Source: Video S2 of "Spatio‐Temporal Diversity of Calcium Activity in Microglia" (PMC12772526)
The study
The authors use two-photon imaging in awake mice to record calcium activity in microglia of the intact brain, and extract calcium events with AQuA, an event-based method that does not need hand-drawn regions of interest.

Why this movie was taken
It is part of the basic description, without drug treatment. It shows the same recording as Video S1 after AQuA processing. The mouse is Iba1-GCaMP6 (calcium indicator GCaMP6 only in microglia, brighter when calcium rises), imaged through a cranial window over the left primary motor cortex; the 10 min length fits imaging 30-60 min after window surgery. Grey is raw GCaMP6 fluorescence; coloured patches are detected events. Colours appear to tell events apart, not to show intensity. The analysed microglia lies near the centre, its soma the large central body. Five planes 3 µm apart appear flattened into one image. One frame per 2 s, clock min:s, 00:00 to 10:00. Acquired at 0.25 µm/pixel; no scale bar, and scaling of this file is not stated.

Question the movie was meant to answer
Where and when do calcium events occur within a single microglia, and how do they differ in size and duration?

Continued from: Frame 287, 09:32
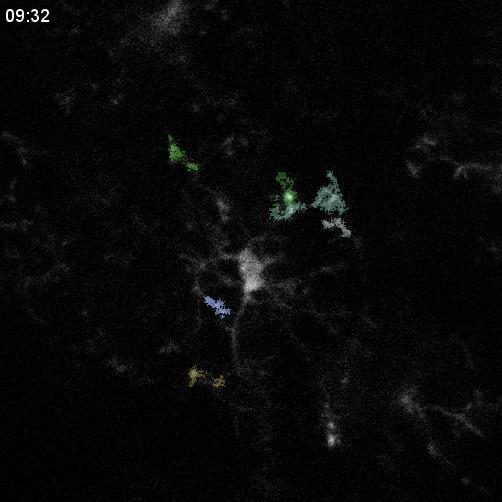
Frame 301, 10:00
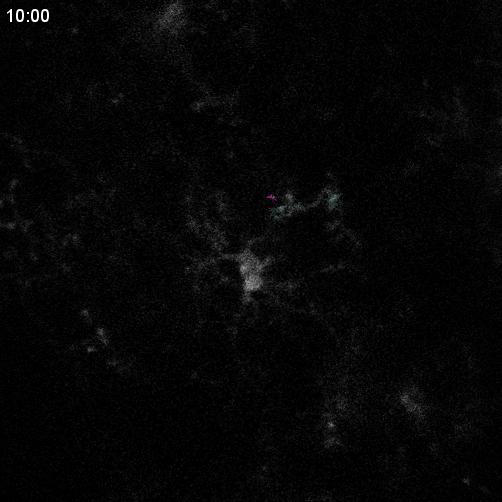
The microglia returns to a quiet state as the recording ends, with calcium still raised in only one upper domain. GCaMP6 in the soma and late-recruited upper branch falls until about 09:46 and then holds steady, so pumps have probably brought the cell near its resting level. The domain beside the lower process is gone by 09:42, lasting only about 10 s.

On the upper side, the branches strengthen until about 09:46 as the thin process joining them to the area beside the patch is marked by 09:36. Both ends then brighten and fade together, suggesting one shared compartment, with relay explaining at most its onset. The event is weak but unfinished at 10:00, after more than 35 s, and never visibly reaches the soma; it may belong to another microglia. A tiny event appears beside the fading patch from 09:50.

This cell therefore combined four widespread events of up to about a minute, the first cut off at its start, with many local ones. Neighbours brighten and dim separately to the end.

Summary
This microglia, a resident immune cell of the awake motor cortex, signals with calcium over a continuous range of scales: local rises in processes, partial rises that include the soma weakly, and events that fill the soma and much of the arbor. In other work, purinergic receptors drive such rises through IP3-dependent store release and calcium entry, including store-operated entry through STIM1 [PMC5331284], and pumps clear them; none of these molecules was tested here.

A widespread event already under way at 00:00 cleared by about 00:40. Local events then dominated, with a weak shared rise near 01:56, until a second widespread event began around 02:40-02:48, held a plateau and faded from about 03:22. A soma-centred event with several nearby branches followed (03:36-04:12), leaving the distal arbor uninvaded. After a quieter period the soma rose again from about 05:30, leading into a third widespread event (marked 05:46-06:58), an upper-arbor event that raised the soma only partly (07:02-07:48), and a fourth widespread event (08:20-09:20). Local domains kept switching throughout, often out of step with the soma. By 10:00 the soma was quiet and only upper peripheral activity remained.

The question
Events occur in distal tips, branches, the soma and most of the arbor, so both place and size vary greatly within one cell. Widespread events cover several times the area of the largest local event and over a hundred times that of the smallest. Duration separates them less: local events last from a few seconds to more than a minute (00:04-01:18 in a distal branch), and widespread ones up to about a minute. The frames at 00:00, 06:28 and 08:32 show widespread events, 03:32 shows a fading one beside several local ones, and 10:00 shows the quiet state.

The movie answers the question clearly in kind but only partly in number. The first event is cut off, marks can lag the real rise or split one event, and soma rises of about 20-40%, as at 01:56, 04:20, 07:15 and 07:50, can go unmarked. Some outer patches may belong to neighbours, and this is one cell soon after surgery; in other work, microglial processes were more active under a recent window than a month later, whereas somata were equally active [PMC7402678].

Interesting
1. The last three widespread events began about 2.5-3 min apart, which may reflect a slow recovery or oscillator. Confidence is low: there are only two intervals, and the soma rose again within seconds at 03:40. Hour-long recordings, with locomotion tracked, could test for periodicity.

2. The upper limb apparently carried calcium inward at 02:22-02:48, from tip to stem to base to soma, and outward at 08:20-09:12, from soma to base to mid-branch and beyond. Processes may therefore both report to the soma and receive from it. Confidence is moderate for the order, low for true propagation. Faster volumetric imaging, local ATP uncaging at a tip or soma, and microglial IP3-receptor deletion could test this.

3. Strong process events sometimes failed to recruit the soma at all, as in the lower process at 06:46-06:56 while the soma kept falling, and sometimes came with only a partial soma rise, as at 07:08-07:24. Recruitment may be graded and need summed inputs or a recovered soma. Confidence is fairly high for the uncoupling, low for the cause. Paired uncaging at varied intervals, together with an endoplasmic-reticulum calcium sensor, could separate these.

